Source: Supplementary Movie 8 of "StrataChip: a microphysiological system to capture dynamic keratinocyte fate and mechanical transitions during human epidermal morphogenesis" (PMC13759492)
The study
The authors build a small microfluidic device in which human epidermal keratinocytes (Ker-CT, an immortalized line) grow on a collagen gel containing human dermal fibroblasts. Exposing the keratinocytes to air makes them form a layered tissue. The authors test what can be followed in it by fixed imaging, single-cell RNA sequencing and live 3D imaging.

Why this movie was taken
It is part of the live-imaging section, which follows individual cells in the intact tissue. No genetic change or drug treatment is described. Nuclei are labelled with the live DNA dye Spy650-DNA (white); cell outlines are not shown. There is a single panel: a maximum intensity projection of a light sheet volume, so nuclei at different depths are flattened together. Frames are 3 min apart, with a printed clock from 0 to 72 min. Scale bar 10 µm. The age of the culture is not stated for this movie.

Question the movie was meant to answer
How do the nuclei of keratinocytes in the living tissue behave over about an hour, and do they all behave alike?

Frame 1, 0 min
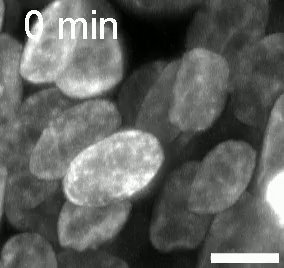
Human keratinocytes here are building an epidermis on a fibroblast-containing collagen gel. In epidermis generally, basal cells attached to the matrix divide, and some daughters detach, move upward and differentiate, while desmosomes and keratin filaments tie neighbours together, so a nucleus can be pushed and reshaped by its own cytoskeleton and by the cells around it. Spy650-DNA shows only the chromatin, so over the next 72 min the movie can test whether nuclei drift, rotate, deform, divide or condense, and whether neighbours do so together.

At the start almost all the cells are in interphase: their nuclei are smooth ovals, the most distinct about 10 to 16 µm long, with mottled chromatin and darker patches that are probably nucleoli, and no clear mitotic figure is visible. The nuclei overlap as expected for stacked cells, although the projection hides which lies above. They already differ: one elongated central nucleus stains more strongly than those touching it, but an overlapping pair farther off is almost as bright, so it is not unique. The one tucked against the central nucleus has a notched, uneven outline, perhaps from local compression. Staining differences could reflect DNA content, chromatin compaction, dye uptake or depth. A saturated body cut off by the edge of the field may be condensed chromatin from a dying cell, but one frame cannot establish that.

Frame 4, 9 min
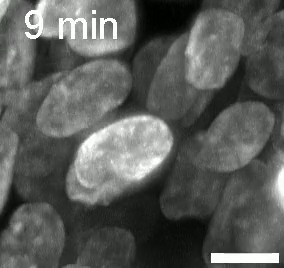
The keratinocytes are moving as sheets that slip past one another, rather than each nucleus wandering alone. Most nuclei, including the pair above the strongly stained one and the ovals beside it, shift the same way at a steady pace, most by about 6.5 µm and one dim nucleus by about 5 µm. The strongly stained nucleus advances only about 2.7 µm, so its upper neighbour pulls clear while the notched nucleus slides into overlap with it. The saturated body at the edge of the field appears to lag similarly, though only part of it is in view.

Nuclei that pass through each other's outlines must lie at different depths, so the laggards probably belong to another layer. Shear between layers, from cell movement or gel deformation, would explain this; whole-sample drift could add to the shared motion but, without a tilt, not to the difference.

The ovals mostly keep their shape, and none enters mitosis. The notched nucleus keeps its ragged far edge as it moves, which weakens my suggestion that its strongly stained neighbour was compressing it.

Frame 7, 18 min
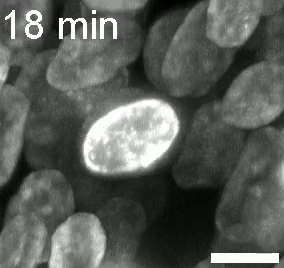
The strongly stained nucleus is now changing on its own: its Spy650-DNA signal, steady until 12 min, climbs, most sharply between 15 and 18 min, and the rim and internal clumps nearly saturate, while its neighbours do not brighten alongside it. The notched nucleus has slid fully within its outline, but overlap alone should not add signal in a maximum projection. The nucleus stays about the same size and smoothly bounded, so it is not yet shrinking as a dying nucleus would. Early chromatin condensation before mitosis or death is possible, as is more dye entry or a shift to a better-lit depth; chromosome threads or collapse would decide.

The layers keep slipping. Most nuclei advance another 5 to 7 µm, the strongly stained one about 2.5 µm, and the dim elongated nucleus beneath the upper-right oval roughly 4 µm, exposing more of it. That intermediate speed suggests graded shear through the tissue rather than just two sheets. No cell has divided.

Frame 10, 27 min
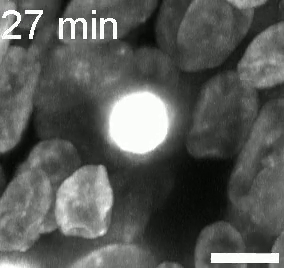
The strongly stained keratinocyte's nucleus has collapsed into a compact ball, most likely the wholesale chromatin condensation of a nucleus being dismantled. Its roughly 15 by 9 µm oval is already saturated and shortening at 21 min, rounds up by 24 min, then tightens slowly to about 9 µm across, losing about a third of its projected area since 18 min. Brightening came first and shrinkage second. At 21 min the last view inside shows a few dim specks in near-uniform signal, without threads, and the smooth edge shows no chromosome arms; both argue against mitosis, though saturation hides most of the interior. Tilting end-on could also give a circle, but would not readily explain the brightening. In other epidermal models, cornifying nuclei also gain DNA signal while shrinking in outline [PMC7099034]. Apoptosis and the nuclear loss of terminal differentiation cannot be told apart without other markers.

Neighbouring nuclei do not follow, so the trigger seems confined to one cell. Layers still slip at similar speeds. The brighter nucleus to its lower left grows a pointed corner, and a fold shows at its trailing edge, probably local strain on a pliable envelope.

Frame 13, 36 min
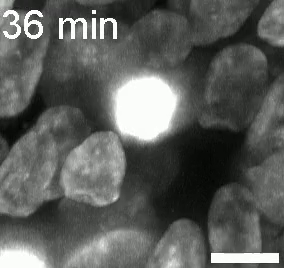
The condensed nucleus stops tightening and holds at about 9 µm across, saturated throughout, while its smooth outline becomes faceted and slightly scalloped by 36 min. The pause does not speak against nuclear degradation: in differentiating rat keratinocytes, nuclei shrink within about 40 min and then stay that size, before their contents are lost [PMC8184862]. Chromosomes pressing outward in prometaphase could also give a faceted edge, so mitosis is less likely but not excluded; a plate that splits in two would establish it.

A haze of Spy650-DNA signal is also growing around the ball, more on its leading and lateral sides than behind it. This could be DNA or dye leaking into the cytoplasm, as reported in cornifying cells [PMC7099034], or out-of-focus glare from a brighter body.

The brighter nucleus to its lower left loses its pointed corner, broadens and dims slightly while keeping its trailing fold. The corner was therefore a reversible deformation, though rotation or a depth change could contribute. Slip continues: this nucleus advances about 5 µm, while the condensed one and the large nucleus below it move only about 2 µm. A dim, intact nucleus emerges beyond the condensed nucleus; it is too far ahead to be the notched one unless that sped up sharply.

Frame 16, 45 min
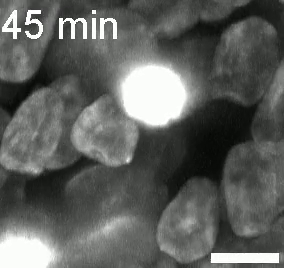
The condensed nucleus is holding its state: still saturated, about 9 µm across and slightly notched along its lower edge, with neither a metaphase plate nor fragments. A stable, shrunken nucleus fits an intermediate in nuclear degradation. In cultured human cells prometaphase and metaphase can also last tens of minutes, so the pause alone does not exclude mitosis. The haze on its leading and lateral sides is a little stronger, while the tissue behind it stays dark. A second saturated body, at the lower-left edge of the field since about 30 min, comes further into view and advances at a similarly slow 2 µm or so per 9 min, so strong condensation may not be unique to one cell, though its identity is unclear.

Slip continues, with the faster nuclei covering about 5 to 7 µm. The ridged, elongated nucleus on the left gains on the dimmer one it overlaps, uncovering more of that nucleus behind it, as graded shear predicts. The nucleus reaching the condensed one tapers ahead while its trailing edge stays folded. Contact could be squeezing it, but its nearest part may simply be hidden under the saturated signal. The upper-right oval keeps a concave trailing edge, so these nuclei deform in different ways while travelling together.

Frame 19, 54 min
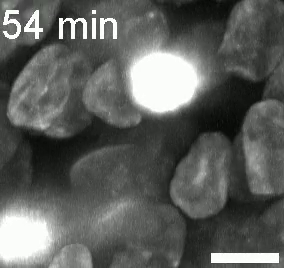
The condensed nucleus still neither divides nor breaks up. About half an hour after rounding, it remains saturated with Spy650-DNA, now roughly 10 by 9 µm, and its notched lower edge has smoothed. Its chromatin is not fragmenting, which fits a nucleus held compact before its contents are lost; mitosis is less likely, although a metaphase plate seen face-on would also be a disc about this wide, and saturation would hide it. The second saturated body stays compact too.

Around them, nuclei are reshaping within minutes. The nucleus beside the condensed one loses its trailing fold by 51 min and its bright tip by 54 min, so contact is not simply deforming it more and more. The ridged nucleus shows sharper internal lines, probably envelope folds, while the right-hand nucleus develops a straighter, squarer trailing edge. Such differences suggest local cytoskeletal or neighbour forces, although rotation could contribute. The ridged nucleus advances nearly 7 µm, its dim partner visibly less and the upper-right oval about 4 µm, so graded slip continues.

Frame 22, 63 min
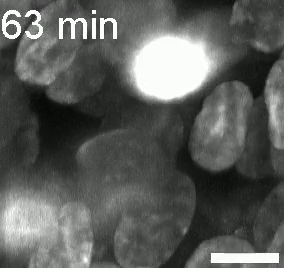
The condensed keratinocyte nucleus begins to spread slightly after its tight plateau. Its saturated Spy650-DNA area widens to about 11.5 by 9.5 µm, nearly a fifth larger in outline than at 54 min, without splitting or shedding fragments. Loosening of dying chromatin or tilting could do this, as could chromosome rearrangement in a mitotic cell, but so could rising brightness, since saturation pushes the apparent edge outward.

The second saturated body does the opposite: its signal drops from 57 min, exposing an uneven, blurred interior inside a wide haze. The nucleus beside the first body also fades by 60 min and vanishes. Two unlike nuclei fading together suggests that one level of the tissue is leaving the imaged depth, although loss of chromatin from the second body, or glare hiding the other nucleus, cannot be excluded.

Shear has steepened slightly. The nearer of the two brighter right-hand nuclei advances about 8 µm, and the pair uncover a dim nucleus between them, while the condensed body and the large dim nucleus below it still creep together at about 2.4 µm. The nearer fast nucleus loses its irregular trailing contour but keeps its central streak, perhaps a persistent envelope fold.

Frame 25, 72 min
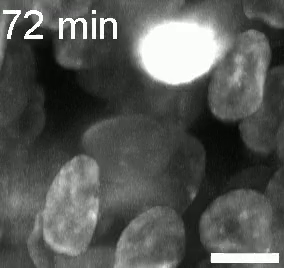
The condensed keratinocyte nucleus ends the movie still saturated and undivided, without separate fragments, about 48 min after rounding. It lengthens a little more by 66 min, to about 12 by 9.4 µm, and then stops changing, so chromatin loosening, tilting or further brightening may contribute. Persistent condensation without chromosome arms, a plate or a split leans toward nuclear degradation, as the authors label this movie, although a prolonged mitosis is not strictly excluded. The later loss of DNA is not seen: in cornifying cells it takes hours [PMC7099034], and saturation would hide an early fall.

The second body fades into diffuse haze without scattering pieces, as it would if it left the imaged depth, though gradual DNA loss could look similar. The mottled nucleus overlapping the large dim one loses its texture between 63 and 66 min, which favours a change of depth.

Layers slip at an unchanged pace: the nearer right-hand nucleus travels about 7.5 to 8 µm past the condensed body, which moves about 2.7 µm, while the dim nucleus beside it covers about 4 µm. The fast nucleus keeps its size and central streak, so the streak looks like a stable fold or chromatin feature. Over the hour, then, these nuclei share a direction but differ in speed, shape change and condensation.

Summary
Keratinocytes in a developing epidermis lie in stacked layers, each nucleus held by its own cytoskeleton and coupled through adhesions to its neighbours. Spy650-DNA shows only the chromatin. Throughout 0 to 72 min the nuclei move in a shared direction but at graded speeds: slow ones cover about 2.5 µm per 9 min, intermediate ones 4 to 5 µm, and fast ones 5 to 7 µm, with one reaching about 8 µm after 54 min. Nuclei cross one another's outlines, so the layers appear to shear, although drift may add to the shared motion.

One strongly stained nucleus departs from the rest. Its signal climbs from 15 min and saturates by 21 min, it rounds by 24 min, and by 27 min it is a ball about 9 µm across. It then holds for half an hour, spreads slightly to about 12 by 9.4 µm by 66 min, and shows no division or fragmentation. Nuclear degradation, the authors' own label for this movie, is the best reading; prolonged mitosis is unlikely but not strictly excluded. The other nuclei in clear view stay uncondensed, while some fold, sharpen or smooth within minutes.

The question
The nuclei do not all behave alike, and the movie shows this clearly. Most remain in interphase-like form and travel together, but they differ in speed and in how they deform. The 0, 18 and 36 min frames show one nucleus brightening and condensing while its neighbours do not; the 36, 54 and 72 min frames show a streaked nucleus overtaking the condensed one. The movie answers only partly what these behaviours mean. Projection removes depth, saturation hides the condensed chromatin, and no cell outlines or fate markers are present. The collapse and plateau resemble nuclear shrinkage in differentiating rat keratinocytes, which precedes loss of nuclear contents [PMC8184862], but the movie cannot separate terminal differentiation from apoptosis, does not show the DNA being lost, and cannot fully separate active migration from gel movement or drift.

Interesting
First, the nucleus brightens before it shrinks. In cornifying cells of another model, DNA signal also rises as the nucleus shrinks, and DNA then leaks out within minutes [PMC7099034]; here a one-sided haze grows around the ball from about 20 to 45 min, which could be such leakage or only glare. Strong staining alone does not predict collapse, because a pair almost as bright stays uncondensed while in view. I am confident of the order, not the cause. Unsaturated imaging with H2B, lamin, caspase and membrane-integrity reporters would test it.

Second, all three saturated bodies seem to move slowly. Condensation may belong to one layer, and an upper position would fit terminal differentiation. Confidence is low, with three bodies, two of them only partly followed. Depth-resolved tracking with keratin 14 and loricrin reporters, plus beads in the gel to measure drift, would test both layer identity and shear.

Third, a nucleus gains a pointed corner by 27 min and loses it by 36 min, suggesting transient forces on a pliable envelope. Confidence is moderate, since rotation could mimic it. Lamin and actin or keratin imaging in 3D, with and without myosin inhibition, would distinguish these.

